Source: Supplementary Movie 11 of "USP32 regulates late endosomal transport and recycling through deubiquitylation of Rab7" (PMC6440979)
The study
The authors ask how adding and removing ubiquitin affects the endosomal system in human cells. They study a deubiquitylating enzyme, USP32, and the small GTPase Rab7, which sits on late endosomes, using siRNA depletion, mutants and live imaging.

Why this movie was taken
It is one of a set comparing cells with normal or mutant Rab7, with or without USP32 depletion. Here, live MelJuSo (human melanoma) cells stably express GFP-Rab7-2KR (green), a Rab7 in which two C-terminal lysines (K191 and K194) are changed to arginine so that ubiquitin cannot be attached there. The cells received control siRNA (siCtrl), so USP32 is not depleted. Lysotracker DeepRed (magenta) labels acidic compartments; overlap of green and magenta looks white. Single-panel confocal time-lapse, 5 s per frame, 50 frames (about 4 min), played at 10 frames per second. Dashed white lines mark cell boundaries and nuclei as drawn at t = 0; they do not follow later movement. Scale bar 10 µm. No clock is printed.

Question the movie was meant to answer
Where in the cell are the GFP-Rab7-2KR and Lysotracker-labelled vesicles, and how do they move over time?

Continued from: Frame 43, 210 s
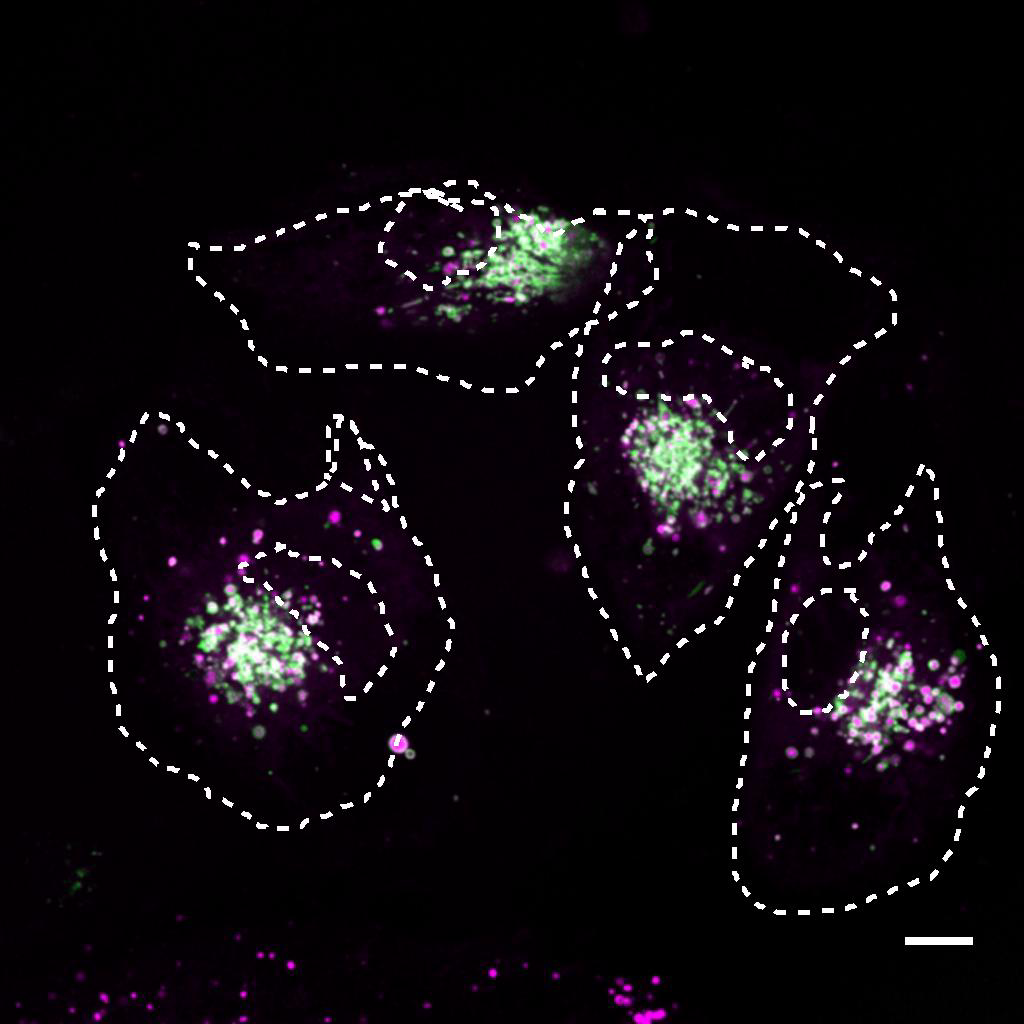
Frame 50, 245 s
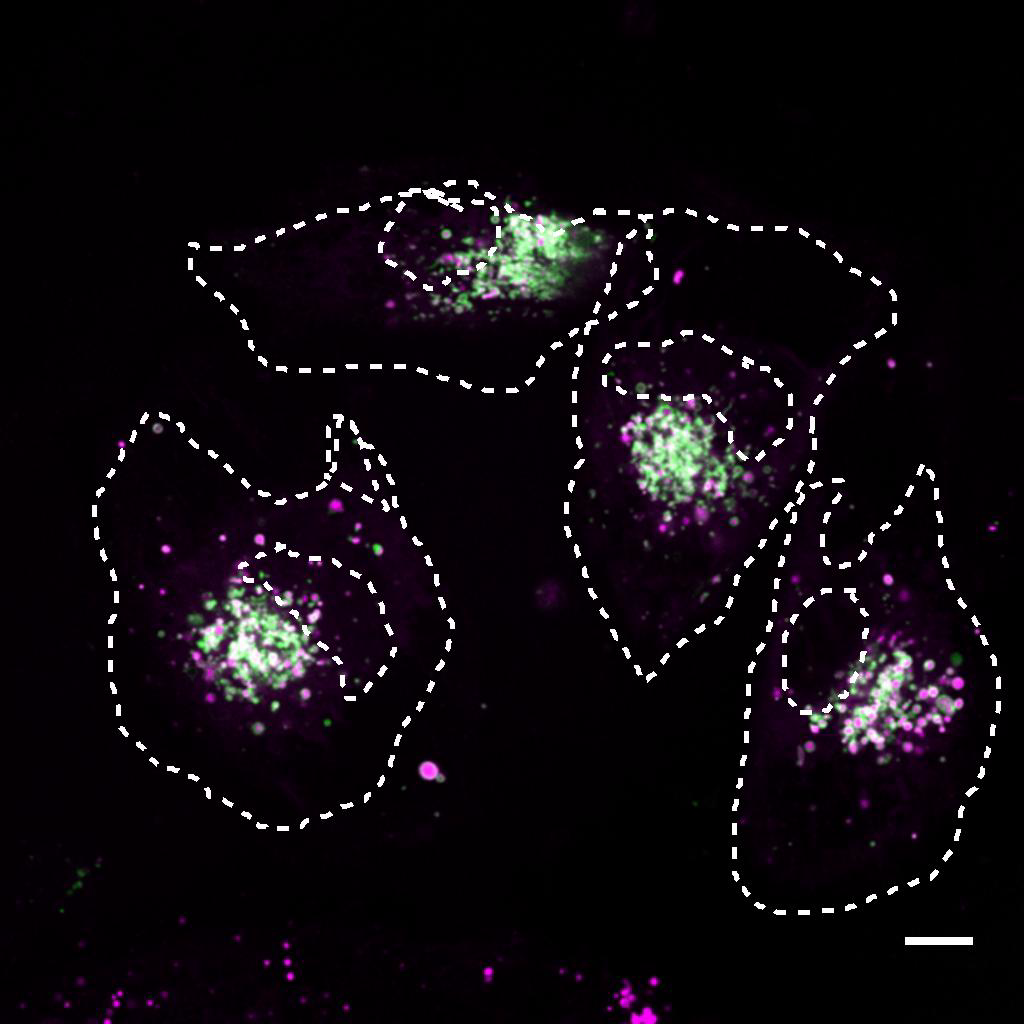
The perinuclear Rab7-2KR clouds persist to the end of the movie, while the most mobile acidic body passes the drawn cell edge. In the lower-left cell, the large Lysotracker body restarts, moves about 4 µm between 210 and 215 s (near 0.8 µm/s), slows, and stops by about 230 s, some 5.5 µm beyond the outline with its ringed companion still beside it. The earlier stop was therefore only a pause. Small doubly labelled puncta also move in this zone outside the outline, so a thin, unmarked cell margin could allow a motor-driven run. Its Rab7-2KR rim fits an organelle of this cell, but release and drifting cannot be excluded.

Clearer evidence lies inside the cells. Below that cell's cloud, the small Rab7-2KR-rich vesicle shifts about 3.5 µm, mostly after 235 s. In the central cell, a Lysotracker vesicle comes into view in the sparse upper cytoplasm by 230 s, is missed at 235 s, and lies about 5 µm farther out at 245 s, including 2 µm in the last 5 s; kinesin could drive this outward run.

The uppermost cell's streaks become grainy again, so its elongated forms are short-lived. The central cell's Rab7-2KR thread persists, while its rod fades only at the end, so some tubules probably last minutes. Retention therefore dominates, with occasional single-vesicle excursions.

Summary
Late endosomes and lysosomes sit where motor-driven transport, tethering and crowding balance. In other work, Rab7 tips this balance inward through RILP and dynein, or outward through FYCO1 and kinesin (PMC6331085), and an ER-anchored ubiquitin scaffold holds vesicles in the perinuclear cloud (PMC4930482). Here, with USP32 present, Rab7-2KR vesicles stay in a dense perinuclear cloud in all four outlined cells from 0 to 245 s. Many also carry Lysotracker, so the mutant reaches acidic compartments. The uppermost cell's cloud fills in by 70 s, but a focus change could explain this. Vesicles rearrange inside the clouds, and no cloud disperses.

A few vesicles move farther, stopping and starting. In the lower-left cell, a small Lysotracker vesicle probably runs 8 µm at 55–60 s (near 1.6 µm/s) and a larger one jumps about 4 µm along the same route at 70–75 s, then parks. One in the central cell moves outward at 120–160 s, and one in the uppermost cell moves inward at 140–160 and 190–210 s. A Rab7-2KR-rich vesicle below the lower-left cloud moves both ways after 170 s. Motors on microtubules probably drive these runs, but neither was labelled. The central cell also shows a Rab7-2KR rod from 25 s until near the end and a thread from 165 s, probably tubules. Slow shifts of whole clouds, up to about 4 µm, may be partly stage drift and partly cell movement.

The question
Most Rab7-2KR vesicles lie beside the nucleus, many overlapping Lysotracker, while Lysotracker-rich, Rab7-2KR-poor vesicles are scattered farther out. The frames at 0, 70, 140, 175 and 245 s show this layout persisting. Most clustered vesicles shuffle locally, and a few outside make runs of several micrometres in both directions, best seen at 55–75 and 120–160 s. The movie answers location clearly and movement partly: 5 s sampling of one plane loses vesicles, and the clouds are too dense to track individuals. It cannot show whether blocking ubiquitin at K191/K194, or depleting USP32, changes the pattern. The wild-type companion movie also shows perinuclear clouds, so a cloud alone is not an effect of the mutation; any difference needs measuring across many cells.

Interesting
1. The lower-right cell keeps a Rab7-2KR-positive, Lysotracker-poor body, nearly 2 µm wide, at its cloud's outer edge from 0 to 245 s. It looks filled rather than ringed, and a Lysotracker-positive vesicle stays against it for most of the movie. The uppermost cell has a larger, dimmer one from about 50 s. They could be late endosomes that fail to acidify. I am fairly sure they persist, but unsure what they are. Ratiometric pH imaging plus LAMP1 and V-ATPase labelling would test this.

2. Several of the clearest runs are by vesicles with little visible Rab7-2KR. Another adaptor system, such as Arl8b with kinesin for outward runs, might move them. Confidence is low to moderate, because at least one Rab7-2KR-rich vesicle also moves, clouds hide short runs and endogenous Rab7 is unlabelled. Faster tracking, with Arl8b depletion and endogenous Rab7 staining, would help.

3. Cells differ: the lower-right cell holds large Rab7-2KR rings around Lysotracker-filled lumens, the uppermost smaller, Lysotracker-poor membranes. Expression level or maturation state could explain this. The difference is clear, but four cells cannot give the cause, and focal plane may contribute. Z-stacks relating GFP level to ring size and Lysotracker signal across many cells would test it.

